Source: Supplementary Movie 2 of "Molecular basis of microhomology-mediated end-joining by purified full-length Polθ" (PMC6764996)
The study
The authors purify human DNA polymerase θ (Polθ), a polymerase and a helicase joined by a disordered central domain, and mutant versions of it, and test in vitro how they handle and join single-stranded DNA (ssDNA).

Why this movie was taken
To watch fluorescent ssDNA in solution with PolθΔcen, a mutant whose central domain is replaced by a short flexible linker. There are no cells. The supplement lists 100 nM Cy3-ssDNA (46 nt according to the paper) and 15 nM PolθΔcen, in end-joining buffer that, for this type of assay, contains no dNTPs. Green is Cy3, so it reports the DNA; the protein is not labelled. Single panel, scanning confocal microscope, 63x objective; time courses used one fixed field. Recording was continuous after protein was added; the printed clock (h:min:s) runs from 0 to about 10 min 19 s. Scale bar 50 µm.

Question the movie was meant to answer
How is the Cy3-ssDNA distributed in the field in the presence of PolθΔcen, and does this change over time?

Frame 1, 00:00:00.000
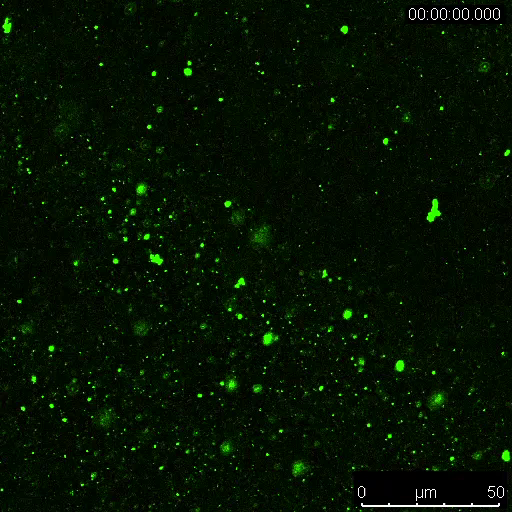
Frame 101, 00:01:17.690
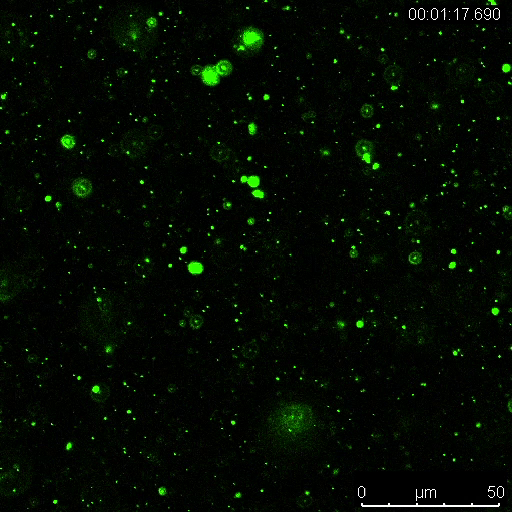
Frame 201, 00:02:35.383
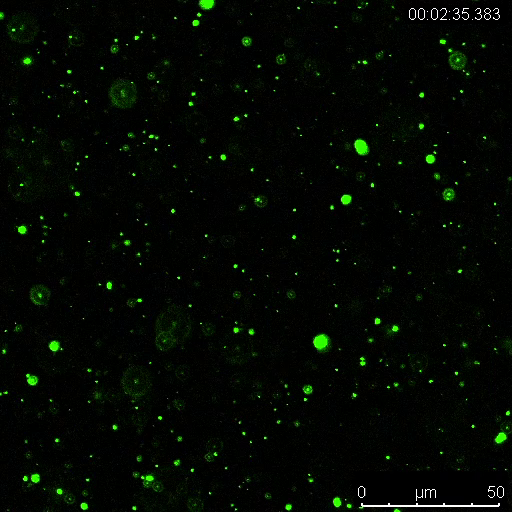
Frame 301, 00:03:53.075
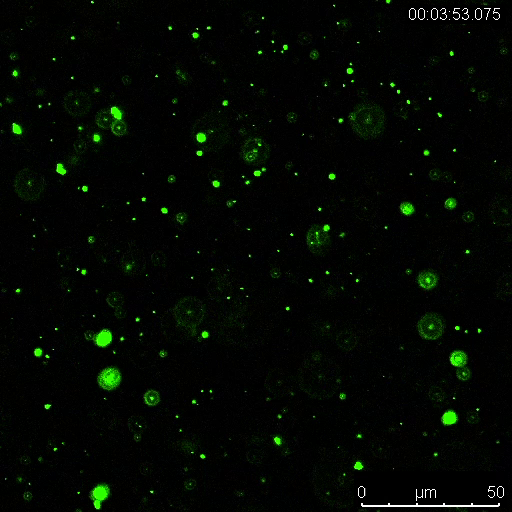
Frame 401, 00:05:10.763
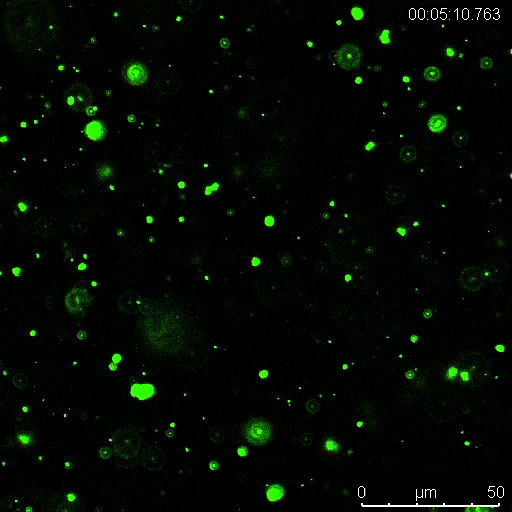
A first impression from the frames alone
The particles seem to fill more volume than the listed DNA and protein could fill at ordinary condensate density. Seen: sharp Cy3 bodies cover very roughly 1% of the field at the start and 1-2% when large bodies are common. Known: 100 nM of a 46-mer is about 1.5 µg/mL, and 15 nM of a protein near 190 kDa (my estimate) is about 3 µg/mL. Inference: an area fraction near 1% approximates the volume fraction, so even complete capture would give only about 0.5 mg/mL inside the particles. Dense protein-nucleic acid phases are commonly tens to hundreds of mg/mL. Either the particles are very open gels or shells, this plane is strongly enriched by settling, other material (buffer protein, salts, preformed aggregate) makes up the bulk, or saturation and section thickness inflate size several-fold. This changes what 'accumulating ssDNA' means physically.

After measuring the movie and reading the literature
DNA-protein particles look too bulky for their contents
In 3 of 3 movies of one shortened repair enzyme, glowing DNA particles appear to take up far more space than the listed DNA and enzyme could fill at ordinary droplet density, but overexposed, uncalibrated single-plane images cannot tell whether the particles are truly sparse, locally concentrated, or bulked out by unlabelled protein.

The decisive tests cannot be run here: there is no calibrated z-stack, protein label or buffer-only movie. Of two substitutes I tried, one failed and one is model-dependent. What remains is a mass balance, not a measured density.

PolθΔcen gathers Cy3-ssDNA into bright bodies. They cover 1.0% of the field for the first 4.5 min and peak at 3.1% near 8.5 min. Threshold changes this 7-fold, and 79-93% of resolved bodies are clipped. With modest corrections the volume fraction is 0.26-0.87%; all settings span 0.03-2.3%. DNA and enzyme total 4.3 µg/mL, so full capture gives 0.5-2 mg/mL, extremes 0.2-13. The shortfall appears in 3 of 3 PolθΔcen movies, but not clearly with full-length Polθ in Movie 1.

Settling could have told dense from open bodies. It did not: 5 of 151 large tracks stayed sharp for 30 s, none of the 18 largest, and bodies left focus more often than they entered, 61 to 28. That allows sinking, though 92 of 151 runs are censored. Brightness inferred from defocused images ranged from 126 to 3,800 grey by model, and the fitted dilution exponent (1.4) did not match my earlier assumption. Most versions imply DNA below 0.4 mg/mL, which leans towards openness.

Enrichment of this plane is the main rival. Flat early area during coarsening speaks against it; the late three-fold rise in volume fraction, patchy first frame and focus losses speak for it. Unlabelled BSA, at 0.1 mg/mL, is 23 times the DNA-plus-enzyme mass. It forms no Cy3 bodies without full enzyme (Fig. 6h), but co-aggregation is untested.

The paper already proposes a permeable gel and gives 5% protein by volume in simulation (Fig. 7). In peer review the authors call density 'seemingly low' and say they lack quantitative insight. Fig. 6j and Supplementary Fig. 7E,F plot size and area, and I found no mass balance. The reader's premise is also too strict: 1 mg/mL G3BP1-RNA droplets are cited in PMC10140143.

Open networks remain my leading explanation at about 42%, with enrichment at 30%. What is new is a rough limit for one enzyme variant.

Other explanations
A. Plane or local enrichment by settling, convection or unmixed enzyme: about 0.3 as main cause. For: patchy frame 1; drift 1-4 µm/s; corrected volume fraction rises about 3-fold after background is depleted, with a 3.1% burst; large tracks leave focus more often than they enter, 61 to 28, and 5 of 151 stay 30 s. Against: roughly 50-100x is needed for 100 mg/mL; early area is flat; 17 of 151 left focus and returned; in-plane Cy3 closure does not exceed the input under moderate dilution models.
B. Size inflation alone: about 0.1. For: 7-fold threshold dependence, 79-93% clipping. Against: the harshest setting (grey 250, shrink, 8 µm section) still gives 0.034-0.22%, i.e. 2-13 mg/mL. Bodies under 1 µm could still be small dense cores.
C. Unlabelled material forms the bulk: about 0.13. For: 0.1 mg/mL BSA in the buffer, 23x the DNA plus enzyme mass; Cy3 cannot see it. Against: no bodies in the no-protein, Polθ-pol or Polθ-hel panels (Fig. 6h), so BSA alone is insufficient; co-aggregation untested.
D. Hollow shells: about 0.03. In the example sequences viewed, rings appear when a body defocuses and filled discs return.
E. Wrong listed concentrations: about 0.02. 100 nM (supplement) versus 40 nM DNA (Methods) changes mass about 20%.

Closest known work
Nearest: PMC6764996 (source, opened). Same particles, low-density gel claimed, 5% by volume in simulation; no mass balance on the movie. PMC10140143 (opened): refractive-index study of low-density condensates; cites in-vitro G3BP1-RNA droplets with G3BP1 at only 1 mg/mL. Same order of density with nucleic acid; differs in protein, liquid state and being a measured value. It shows the reader's 'tens to hundreds of mg/mL' is not general. PMC12669041 (opened): compares condensate volume fraction seen by microscopy with that predicted from phase diagrams; same logic, calibrated, other proteins. PMC10113159 (opened): RPA-ssDNA condensates, no density balance in passages returned. PMC11236980 (title and abstract only): PARylation-driven liquid demixing recruits Polθ. LEFT AS NEW: only a rough upper-limit mass balance for PolθΔcen particles; nine searches found no density measurement for Polθ particles.

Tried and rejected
Settling as proof of low density: rejected. Only 5 of 151 large tracks stayed sharp 30 s or more, the focus range is assumed, flow may be vertical, 92 runs are censored, and focus losses exceed gains 61 to 28 (first pass). Tracks can include the same body more than once. Defocus brightness as an independent measure: demoted. First pass (32 tracks, exponent 4, about 740 grey) did not survive calibration: within-track exponent median 1.4, result spans 126-3,800 grey; exponent 2 fails because bodies clip at 255. Edge profiles were too clipped. Speeds of sharp and defocused bodies differ by 10-15% after 280 s but not at 100-160 s, so slight shear only. No duplicate frames among the kept ones.

